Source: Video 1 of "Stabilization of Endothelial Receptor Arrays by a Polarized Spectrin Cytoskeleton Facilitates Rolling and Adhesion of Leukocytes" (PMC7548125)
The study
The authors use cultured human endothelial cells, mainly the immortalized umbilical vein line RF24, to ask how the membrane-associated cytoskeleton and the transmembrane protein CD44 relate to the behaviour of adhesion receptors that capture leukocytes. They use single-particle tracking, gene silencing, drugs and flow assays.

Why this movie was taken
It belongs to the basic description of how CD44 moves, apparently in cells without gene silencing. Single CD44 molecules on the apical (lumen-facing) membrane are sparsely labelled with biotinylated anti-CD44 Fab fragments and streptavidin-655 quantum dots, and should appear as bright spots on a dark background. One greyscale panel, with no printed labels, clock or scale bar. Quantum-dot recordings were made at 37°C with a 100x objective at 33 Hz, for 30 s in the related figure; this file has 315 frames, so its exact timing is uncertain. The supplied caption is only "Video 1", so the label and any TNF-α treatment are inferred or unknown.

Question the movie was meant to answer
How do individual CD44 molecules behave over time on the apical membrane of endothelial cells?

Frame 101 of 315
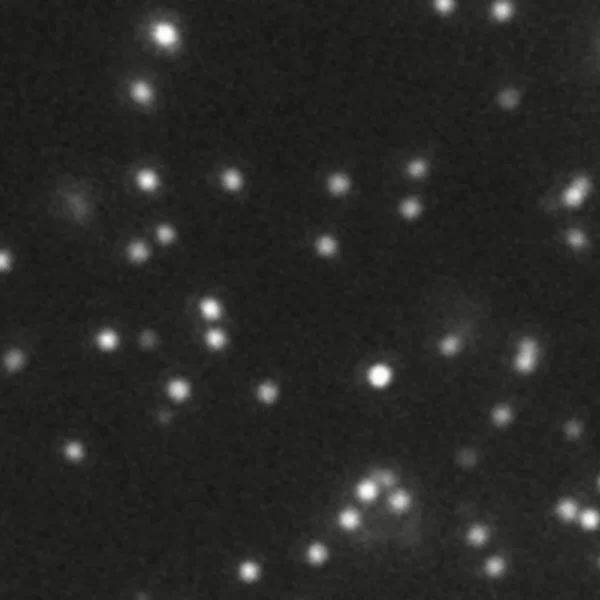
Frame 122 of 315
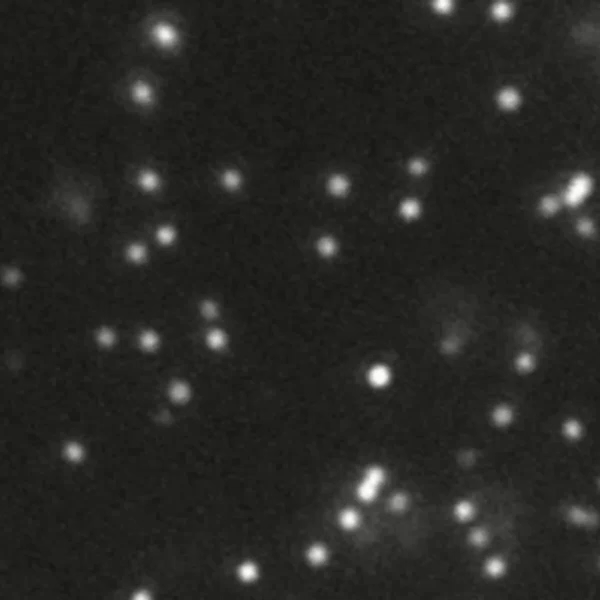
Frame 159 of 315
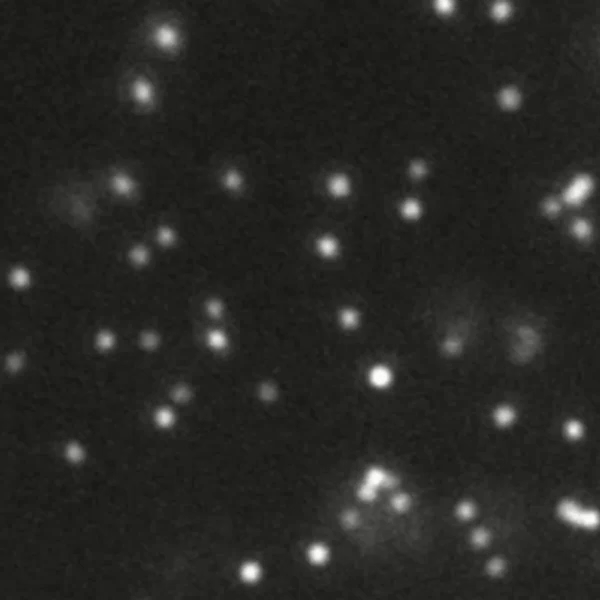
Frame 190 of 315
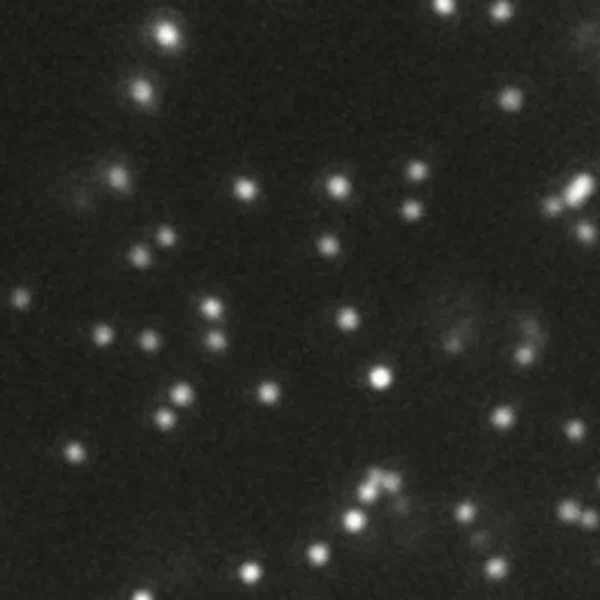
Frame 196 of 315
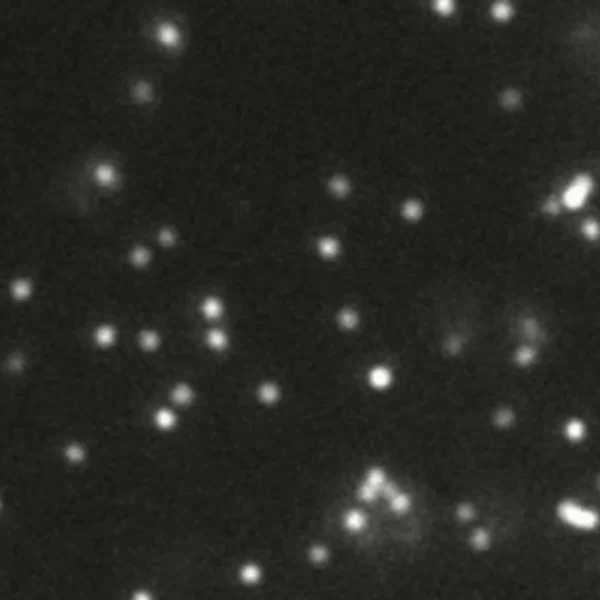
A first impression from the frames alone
One receptor stops at a few discrete sites, and its last site is close to its first long one. Seen: it is held at about frames 97-185, 198-243, 252-275 and from 287, with quick moves between. The last site lies only about a quarter to a third of a spot width from the first long-lived one, after stops more than a spot width away. Inference: a pre-existing binding site or small cortical domain may be revisited, instead of the receptor being caught anywhere at random. The offset exceeds the scatter seen while held, so either the sites differ or the anchor moved. Identity across dark intervals near frames 64 and 196 is probable, not certain.

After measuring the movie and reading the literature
Receptor re-stops near an earlier site, perhaps by chance
One CD44 molecule on an endothelial cell alternates between being held still and moving quickly, and its last stop is close to but measurably apart from an earlier one, which chance could produce without any return to a fixed binding site.

What cannot be tested comes first: no cytoskeletal marker was imaged, so what holds the molecule is unknown, and one molecule in one movie cannot establish a shared binding site.

The behaviour itself is confirmed. One CD44 quantum dot, fitted in 311 of 315 frames, is held at frames 97-185, 198-241, 252-274 and 288-315 with rapid moves between. It was also held at about 3-20 and 25-56, with a loose pause near 73-82, which the first reader did not count. Dark gaps are single frames and no other dot enters the window, so one identity is probable.

The last stop is 5.6 pixels from that of frames 97-185, about a third of a spot width, against a scatter of 0.4 pixels. Over the same windows 0 of 21 tightly held dots shifted more than 2.7 pixels. Six of all 31 long-lived dots did shift at least 5.6 pixels, but each was loose in one window. Return to the same fixed point is therefore rejected, and a moved anchor is unlikely rather than excluded.

Is the closeness more than chance? Counting all seven stops, walks made from the molecule's own steps give some pair this close in 25% of free walks and 53% of walks confined to the area it visited. Three results lean the other way: that particular site is hit by only 1.7% of walks, the reader's four stops alone give 1.5% under one null and 18% under another, and eight multi-stop tracks together hold 8 close pairs against 3.9 expected, p=0.036, or 0.08 without this molecule. That excess mixes in slow, confined tracks. At 1.5 and 3 pixels there is none, where re-use at a quarter of stops would have been detected over 90% of the time; re-use at a tenth would be missed about half the time.

Video 2's left panel repeats the stop-and-go but no near-return (0 of 2 usable sequences); its right panel, by the text spectrin-silenced, has little arrest.

The paper reports seconds-long immobilization broken by mobile bursts from this very video, and draws molecules with several stops, some tens of nanometres apart. It does not test re-use of sites. The nearest such test I opened is for KRas, whose immobilization sites cluster across molecules in nested domains.

I conclude that this is the published stop-and-go, with two stops close together probably by chance. A corral-sized patch holding several anchors remains possible at about 15-18%.

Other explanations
1) Corral-sized domain with several anchors (0.18). For: excess of close pairs at 5.7 px (8 versus 3.9), coming from 5 of 8 tracks; paper's corrals of 0.012 um2, about 110 nm across, against 5.6 px, roughly 70-90 nm if spot sigma is 95-120 nm (inferred scale). Against: excess weak and not corrected for slow, confined tracks (6 of 8 pairs come from tracks 13, 14 and 17, one of them beside another dot); other stops of this molecule are 9.5-43 px apart. 2) Same anchor, which moved (0.07). For: 6 of 31 long-lived dots shifted by 5.6 px or more. Against: all six were loose in at least one window; 0 of 21 tight dots did so. That tightness filter itself removes dots that moved inside a window, so the test is good but not absolute. Site 4 itself kept to 0.4 px through frames 97-185. 3) Second dot replacing the first (0.04): one-frame gaps, lone dot, matching brightness and width. 4) Stage drift (0.01): correction widens the offset from 4.9 to 5.6 px.

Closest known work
PMC7548125 (source, opened): same CD44 and same video; stop-and-go with several stops per molecule is reported and drawn; site re-use is not tested. What is left as new is only the near-coincidence of two stops of one molecule, which chance can explain. PMC7060040 (opened): KRas G12D immobilization sites cluster across molecules, nested in intermediate domains of a few hundred nm, some lasting minutes, tested against simulated diffusion; the nearest test of site re-use, in another protein and cell. PMC5500227 (opened): potassium channels have raised probability of returning to the site just left, with actin compartments and immobilization in clathrin-coated pits. PMC7152780 (opened): LYVE-1 in lymphatic endothelium is confined in actin corrals, contrasted with CD44, which binds actin through its tail. PMC10170156 (opened, word search for revisiting found nothing): EGFR in tetraspanin nanodomains.

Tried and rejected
Tests that went against chance or stay open: pooled 5.7 px excess, p=0.036 (0.08 without the selected track); 1.7% for that one site; 1.5% for the four-stop version under hop rotation; 6 of 31 long-lived dots shifted 5.6 px or more. Exact same-site return: rejected by offset. Positive control: a blinking held dot is re-found within 0.2-1.9 px (tracks 49/56), so a real return would have been visible. Site sharing between molecules: only pairs 30/41 and 49/56 in the main movie, most simply blinking or label swaps in a crowded pair; none in Video 2 left. Passing old sites: within 3 px of the second site at frames 283-284 without capture; two frames, weak. Video 2: 96% of left-panel detections arrested, 15% in the right; after drift correction with 12 held dots, the two left sequences have nearest non-consecutive stops 14.6 and 48.1 px apart against a scaled threshold of 7.0 px. The right panel had no usable drift reference. Panel labels are inferred from the text. A first linking gate of 10 px broke the focal track; it was not used. Co-imaging the cytoskeleton cannot be done with these files.

